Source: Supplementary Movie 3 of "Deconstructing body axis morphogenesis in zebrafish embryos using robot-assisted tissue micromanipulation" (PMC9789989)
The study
The authors use a robotic microsurgery platform to cut tails from living zebrafish embryos and perturb them mechanically, then film them to test how the notochord, presomitic mesoderm and tailbud contribute to body axis elongation and somite formation.

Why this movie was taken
It belongs to the confinement experiments. A tail explant (somite 11 to the end of the tailbud, cut from an embryo at about the 15-somite stage) is embedded in 2% low-melting-point agarose, which physically constrains it; other explants were left free to elongate. It carries the transgenic marker H2B-mCherry, which labels all nuclei (shown in white). There is a single panel, with fluorescence probably acquired by light-sheet microscopy at 28 °C. One frame is shown per hour, from 0 to 8 hr (clock printed top left). Scale bar 100 µm. The black arrowhead, added by the authors, marks a site along the notochord; it is at the same image position in the first and last frames. The anterior and posterior ends are not labelled.

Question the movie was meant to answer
What happens to the shape and position of the notochord and the surrounding tissue over time when the explant is confined?

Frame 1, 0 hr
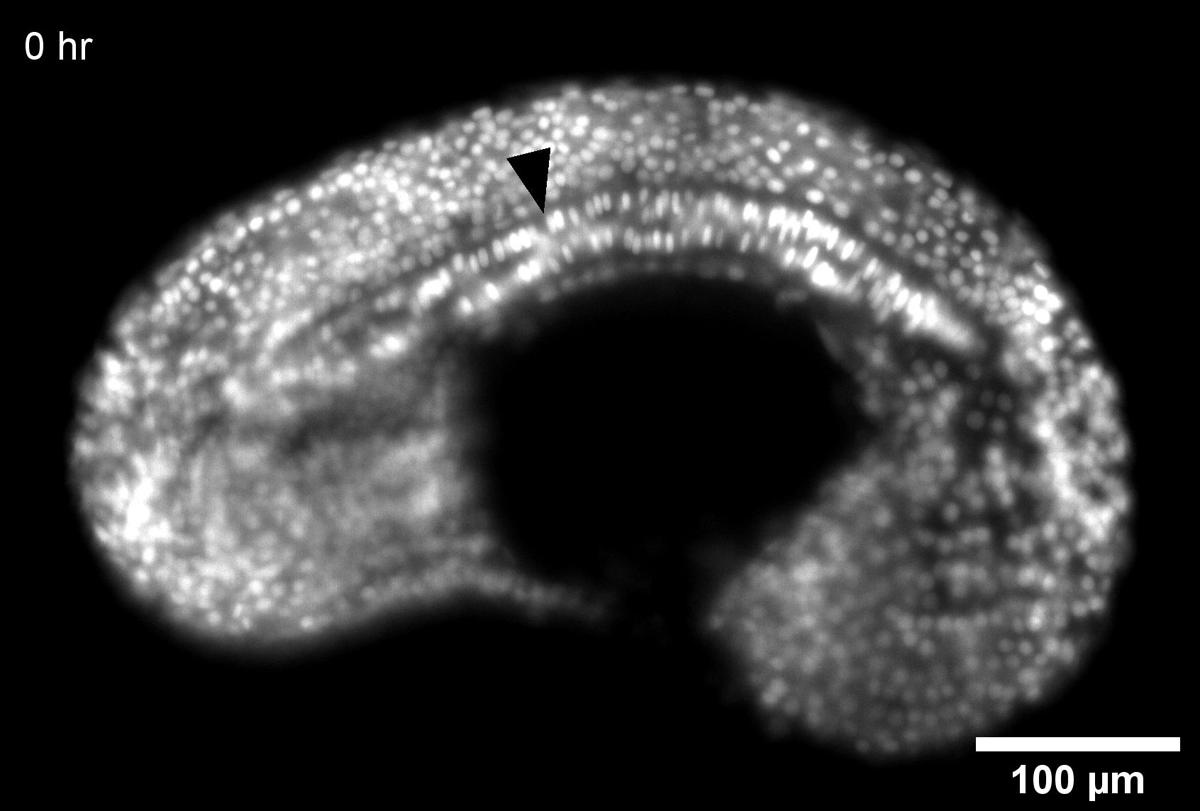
This tail explant carries the tissues that lengthen the zebrafish body: a tailbud that supplies progenitors, presomitic mesoderm that segments into somites, the neural tube, and the notochord along the midline. Notochord cells normally intercalate into a stack-of-coins rod. Their vacuoles then swell inside a constraining sheath, so the rod lengthens, stiffens and can push along the axis (PMC8327291), while the tailbud and presomitic mesoderm add and rearrange cells around it. Agarose resists that lengthening, so the experiment asks whether the notochord stalls, bends or slides relative to its neighbours.

At the start, the notochord is a smooth, continuous arc. H2B-mCherry shows its nuclei as regular rows, many elongated across the axis, as expected of flattened, stacked cells. The rows run unbroken past the arrowhead with no kink; this gentle curve probably reflects the embryo's earlier wrap around the yolk, whose unlabelled remnant probably fills the dark hollow of the arc. A thin row of nuclei beneath is probably hypochord or endoderm, and the dense nuclei on the convex side are probably neural tube and overlying tissue.

Near one end the rod stops short of a rounded mass with faint cross-rows of nuclei. These look like somites, so this is probably the anterior, cut end. At the other, its rows become blurred and less ordered inside a dense, unsegmented swelling, probably the tailbud, where new notochord cells would be joining.

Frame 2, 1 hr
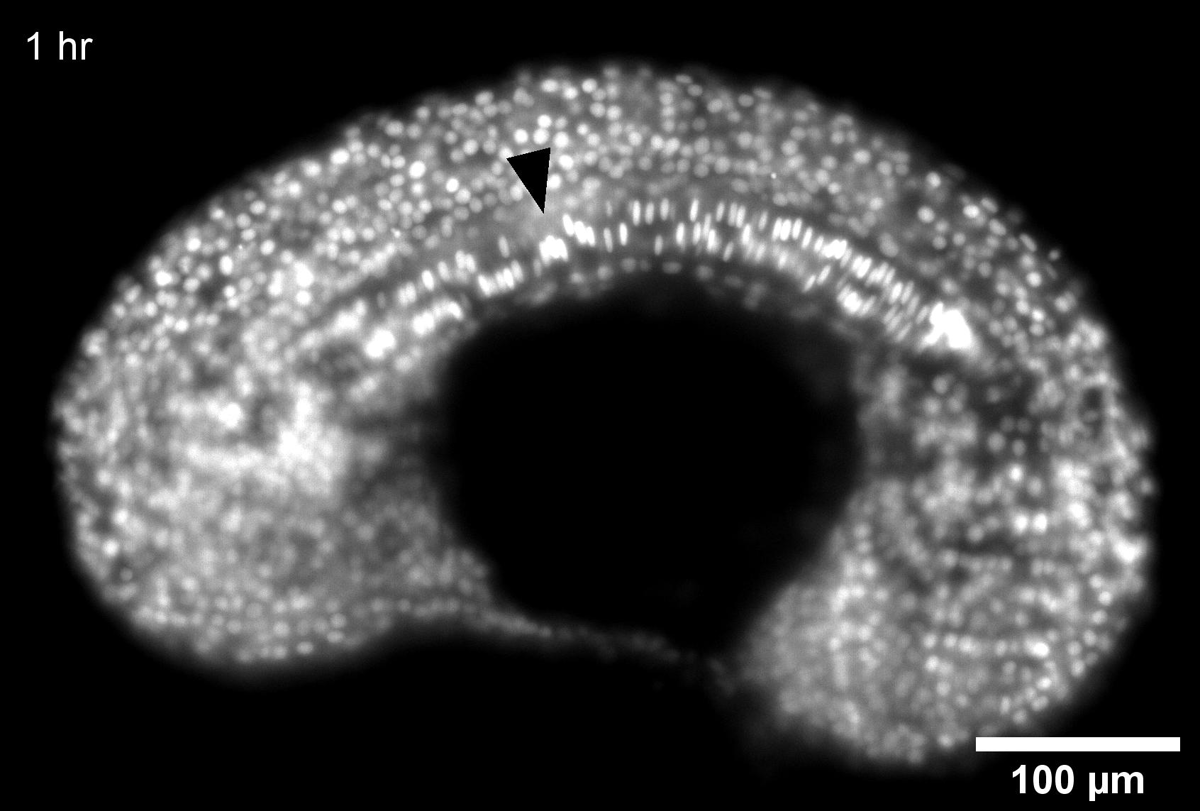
The confined explant is still a living, slowly changing tissue, but its notochord has not buckled. It remains one arc, and its anterior tip, beside the somite-bearing end, has not visibly advanced. The whole explant has become only about 20 µm wider, so the agarose permits limited expansion.

The finest change is at the arrowhead, where notochord nuclei sit roughly 10 µm farther toward the concave side and their two rows look less evenly separated. Swelling vacuoles could push nuclei aside, and axial load could begin to deform the rod here, but a slightly different optical section would look similar. I would not yet call it a bend.

A thin cellular strand now spans the gap between the explant's two ends, where previously it could be followed only partway. It is probably skin covering residual yolk or spreading over the wound, though it may simply have come into focus.

Cross-rows of nuclei in the rounded mass are clearer, as expected of somite borders, and support placing the anterior end there and the tailbud at the dense, unsegmented end.

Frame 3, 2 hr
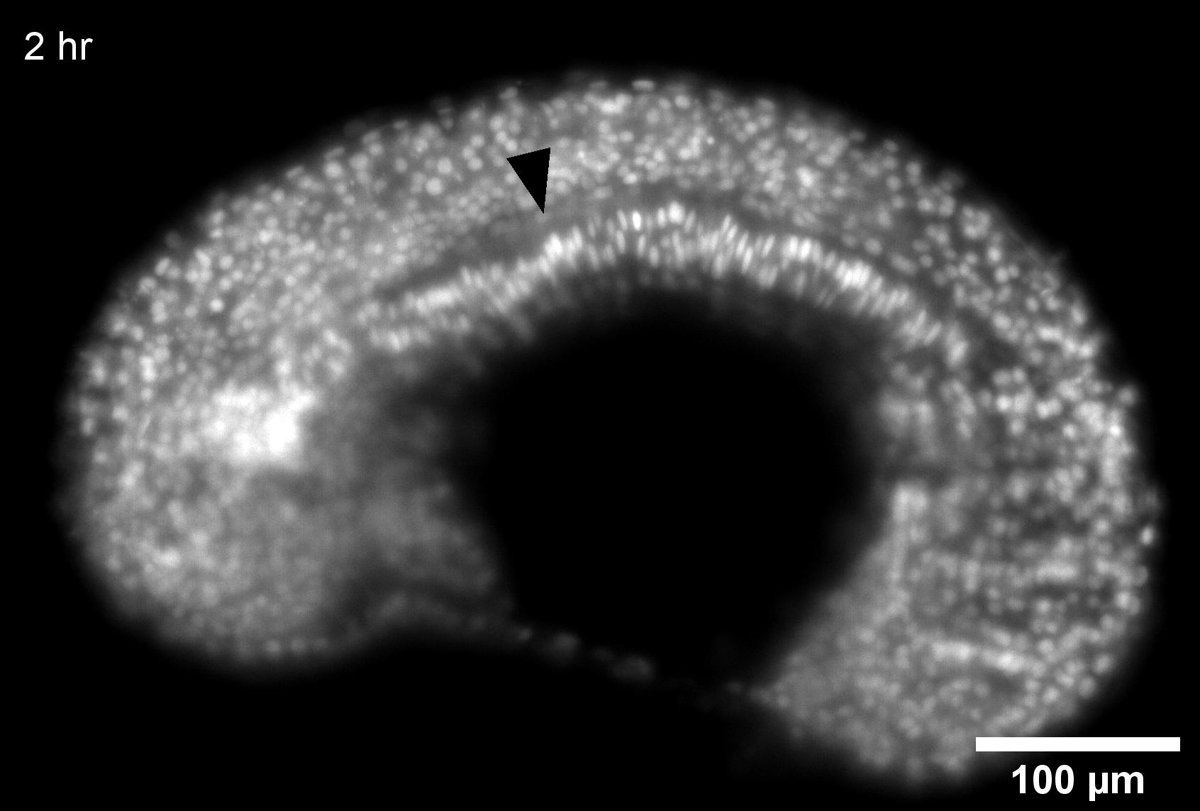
The confined explant shows no net lengthening this hour. Its outer ends are no farther apart, so the expansion noted at 1 hr has stalled or was partly a change of optical section.

The notochord remains unbroken, but beyond the arrowhead, toward the tailbud, its convex-side nuclei lie about 10 µm farther inward. The dark line between them and the probable neural tube is broader, though a thinner one was already there, so it is probably the ordinary border between the tissues rather than detachment. The rod now looks straighter there, with a faint angle near the arrowhead. Blocked elongation could be loading it in compression, but its two rows also blur together and the bright cluster at its anterior tip fades, so a shifted focal plane could explain much of this. Buckling remains unproven.

Cross-rows of nuclei persist in the rounded anterior mass, roughly 40 µm apart, as expected of somite borders, so the tissue that had segmented stays segmented under confinement.

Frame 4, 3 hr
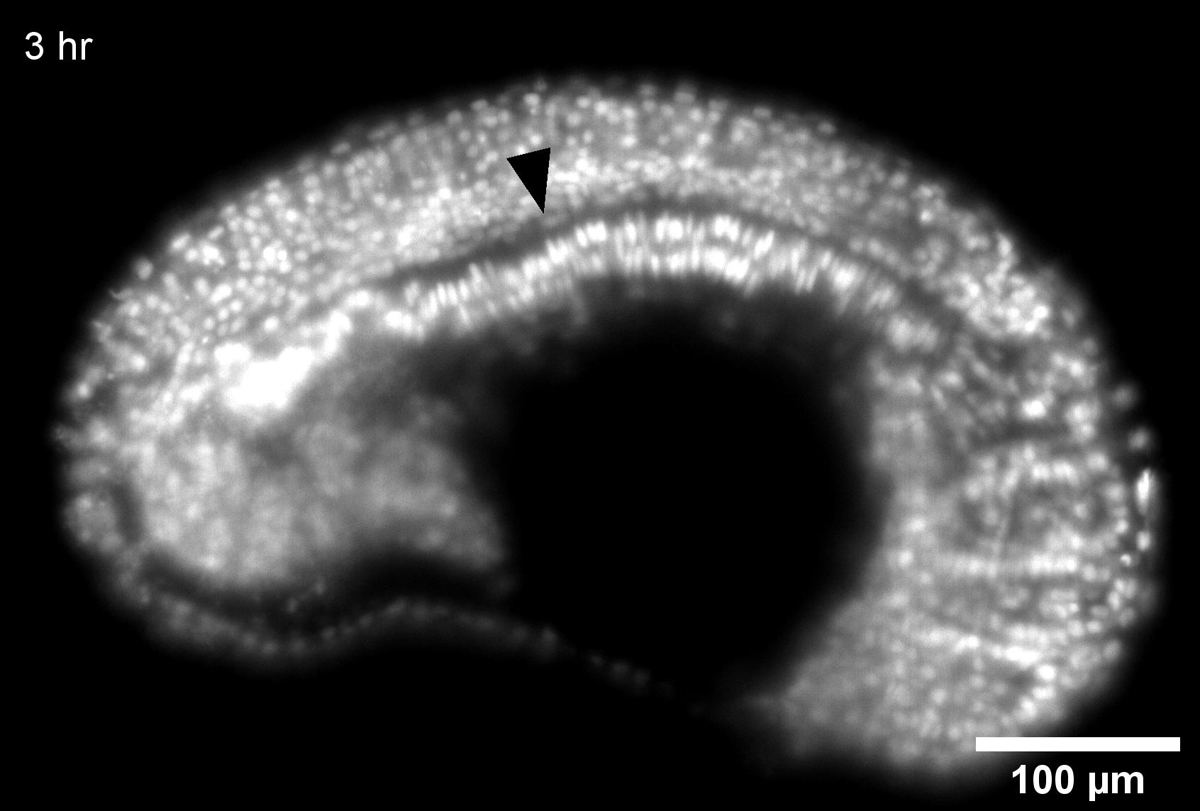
The confined explant still gains almost no net length, and its notochord holds as a continuous rod without buckling. Two rows of transversely elongated nuclei, typical of stacked notochord cells, now read clearly through the arrowhead region. Near the arch's crest they lie only about 5 µm farther inward, while at the arrowhead the rod has not moved, giving a flatter, smoother arc. This could be compressive load, but elongated nuclei in the probable neural tube and the sharper rows suggest the section moved closer to the midline.

A dark border now separates notochord from neural tissue along nearly the whole arc, as expected where the notochord's sheath meets the neural tube. The notochord also tapers into the compact, bright nuclear cluster in the tailbud end, consistent with it joining progenitors there.

Around that end, a dark space separates the core from a thin outer cell layer, probably epidermis. Fluid may be accumulating or the core retracting, though the previous section's superficial nuclei could have hidden the space. In the study's freely growing explant a clear pouch also forms under the skin below the tail, so this need not be damage from the agarose.

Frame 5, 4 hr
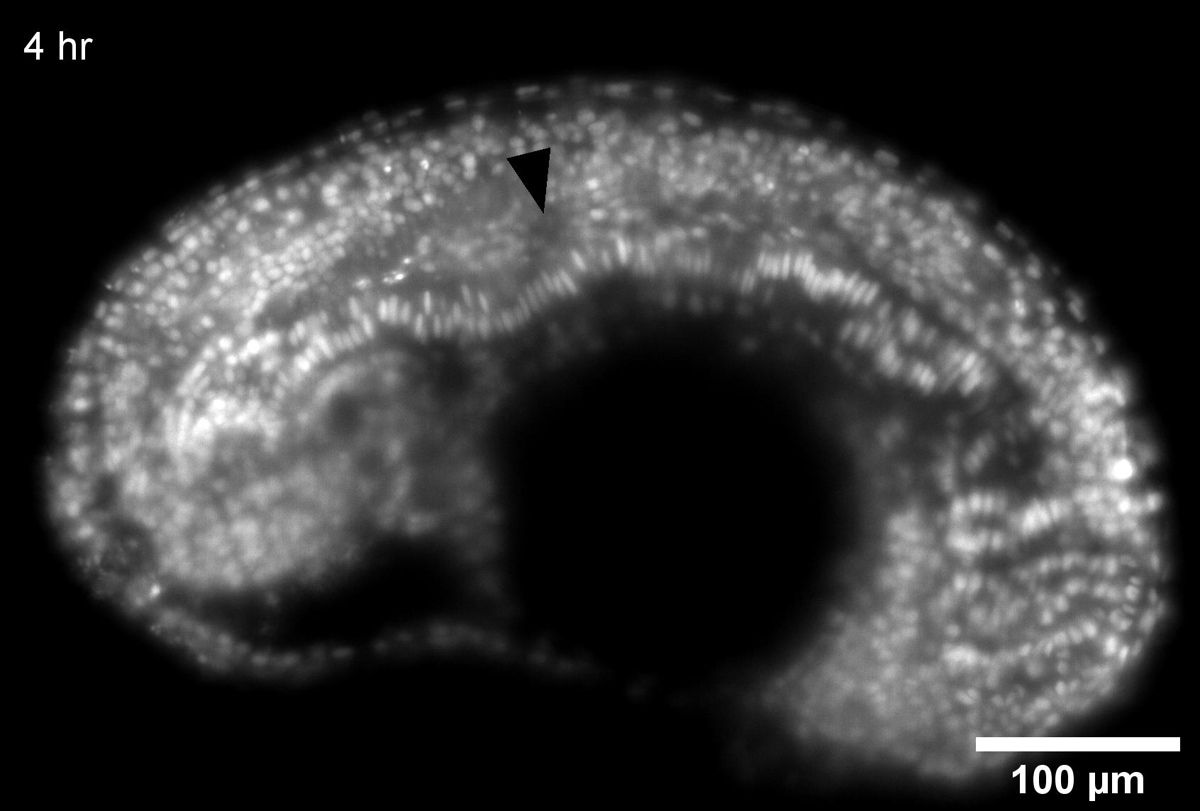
The confined notochord now appears to bend, the strongest sign of buckling so far. Its elongated nuclei drop toward the concave side between the arrowhead and the tailbud, then climb steeply to the crest, reversing the arc's curvature locally. The trough is centred roughly 30 µm to the tailbud side of the arrowhead and is about 15 to 20 µm deep. The explant widened only about 10 µm, so a rod still gaining length would probably have to fold. A changed section contributes, since only one nuclear row shows through the bend, and the next frames must confirm that it lasts.

Toward the probable anterior end, the two nuclear rows are spread apart, and sparse nuclei lie in a dark space beyond them. Vacuole swelling, which normally progresses from anterior to posterior (PMC8327291), could cause this and supply the pushing force. A changed section could look the same, and vacuoles are unlabelled here.

The somite-like rows there are crisper, consistent with continued differentiation or sharper focus, and support placing the tailbud at the opposite end.

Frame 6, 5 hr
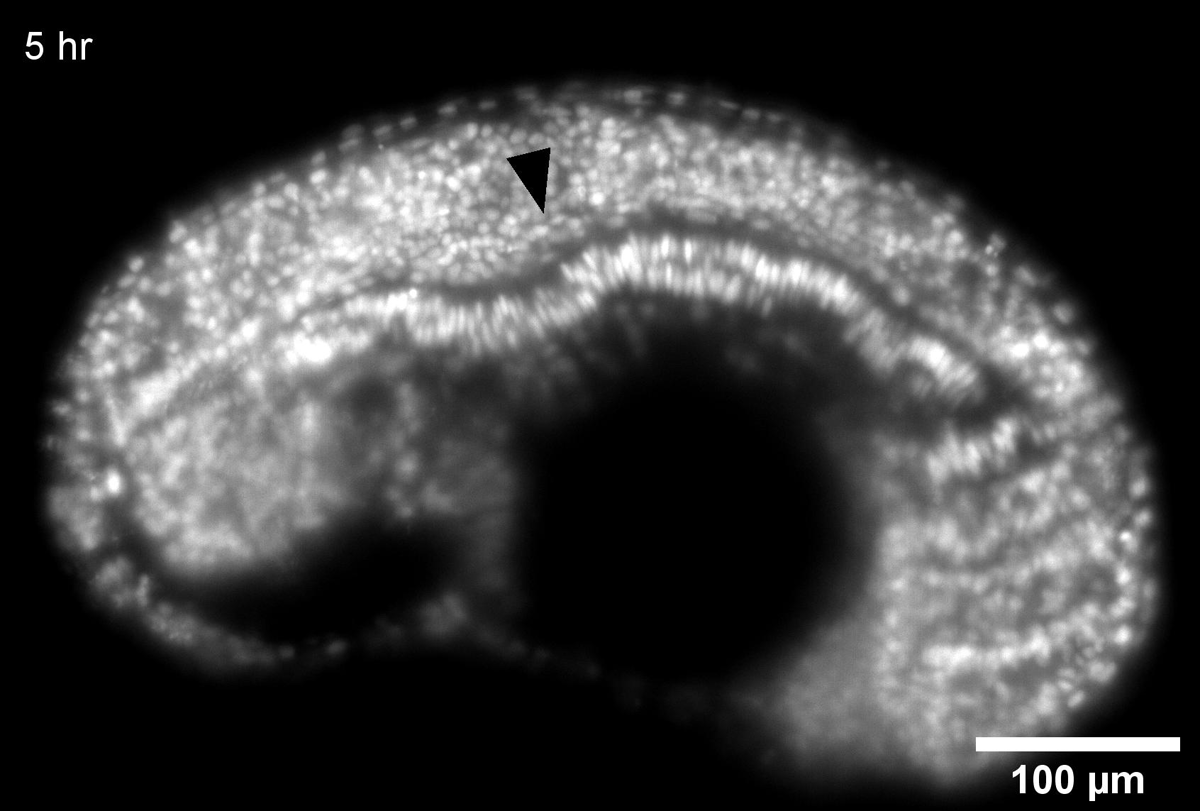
The confined notochord is buckled, and the bend now holds in a section through the rod's full width. Both edges, packed with transversely elongated nuclei, dip toward the concave side between the arrowhead and the tailbud, then step up to the crest, so a changed section alone no longer explains it. The explant gains no length, consistent with a rod that is still extending, or being pushed, and taking up that length as a bend. The stacked nuclei stay unbroken, so it flexes rather than fractures.

The bend is not fixed in place: the trough's centre lies some 4 to 8 µm closer to the arrowhead, that is, toward the anterior, and its steep anterior wall has advanced with it. A shift this small needs confirmation, because the section has changed as well.

The ventral face of the probable neural tube follows the same contour, so the two tissues probably deform together, although the dark border between them looks wider over the dip. The dark space beneath the tailbud-end mesoderm is also larger in this section, extending farther under the tip.

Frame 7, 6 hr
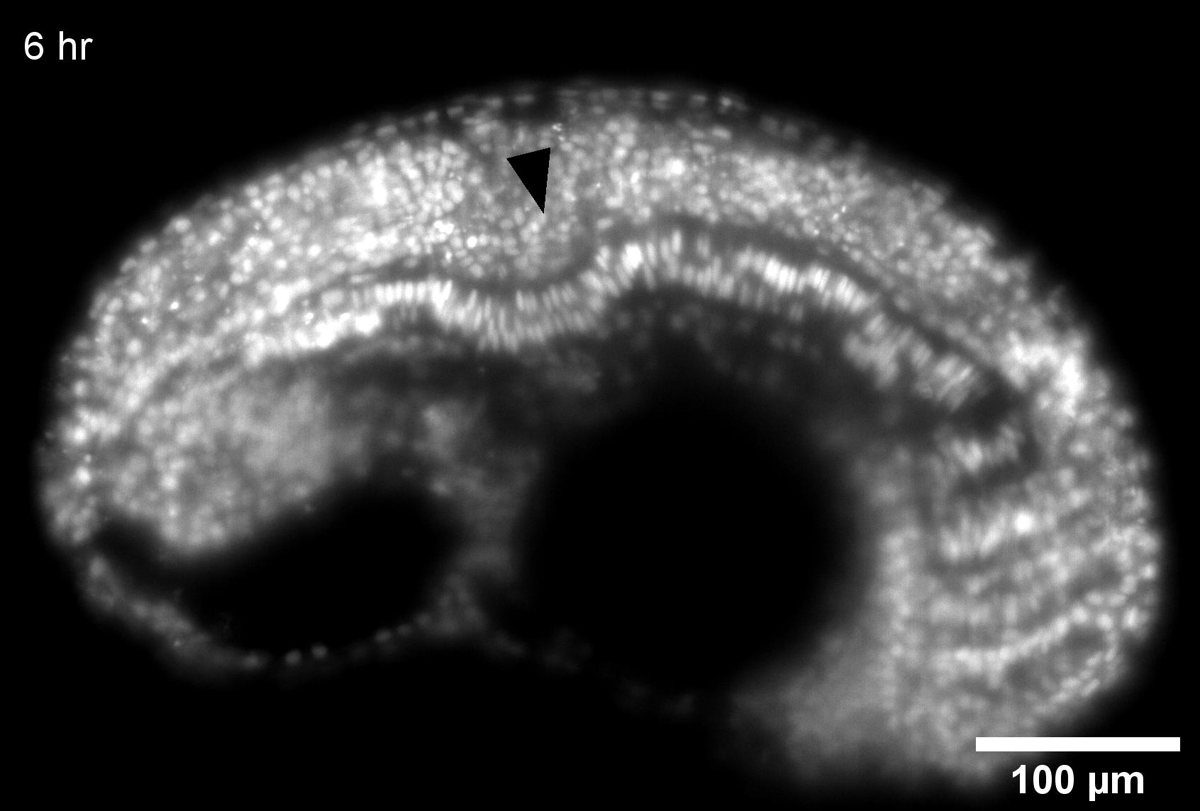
The notochord's buckle is sharpening into a distinct trough and travelling anteriorly. At 5 hr the rod sank gradually from the tailbud side. Now it leaves a short, straight run of neatly stacked nuclei, turns abruptly into the dip, then climbs to the crest, so the bend has a clear shoulder on both sides. The trough's centre has moved about 15 µm toward the anterior and now lies within about 10 µm of the arrowhead, although the explant's outer outline has hardly moved, so the bend shifts within the explant rather than with it. The rod on the tailbud side is probably still being pushed or lengthened into the fold. Nuclei change tilt along the curve, as expected if stacked cells rotate with a bending rod and stay in order.

The probable neural tube bulges into the trough and follows it closely, which favours joint deformation.

Beneath the tailbud-end mesoderm, the dark space has grown by nearly half in this section, reaching toward the tip, and the tissue edge has pulled back from its thin outer layer. A strip of cells separates it from the probable yolk remnant. Fluid accumulation or tissue compaction could do this, though a shifted section remains possible.

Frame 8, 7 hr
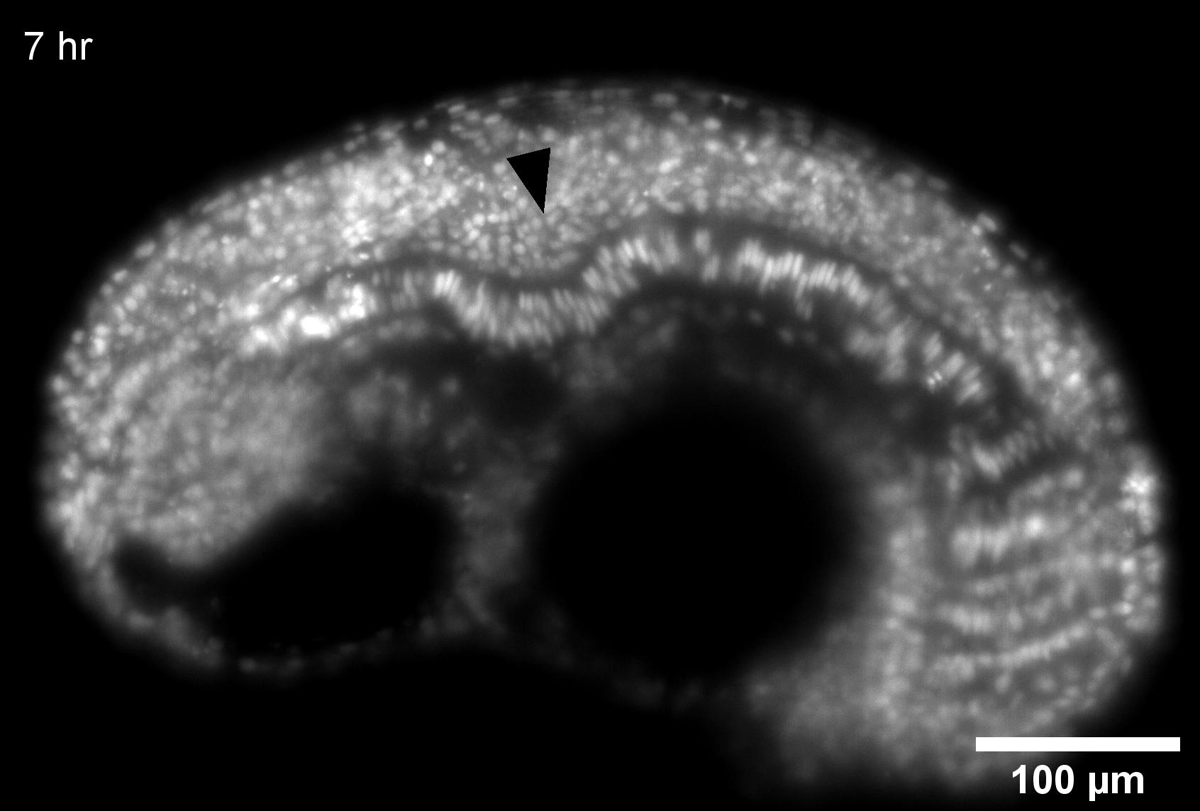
The notochord's buckle is now tightening more than it is deepening. At 6 hr the trough was a gentle bowl. Now the rod drops more steeply from its tailbud-side shoulder, runs along a short, flat floor, and climbs steeply to the crest, so bending is concentrated at its corners. The trough is only a few micrometres deeper, and its centre has crept a further few micrometres anteriorly, so the migration of the bend has slowed. The transversely elongated nuclei stay in sequence around these corners, so I see no break. The explant is no wider, and compression from continued notochord extension or axial pushing probably still feeds the fold. The probable neural tube fills the trough closely, again favouring joint deformation.

Behind the shoulder, the neat run of stacked nuclei looks patchier, with a thin, probably hypochord row beneath. Cell rearrangement is possible, but a slightly shifted section is likelier, since nuclei throughout the tailbud end have also changed sharpness.

The dark space under the tailbud-end mesoderm is about a tenth larger in this section, although its narrow extension toward the tip has shortened. Fluid accumulation or tissue compaction may therefore be continuing more slowly.

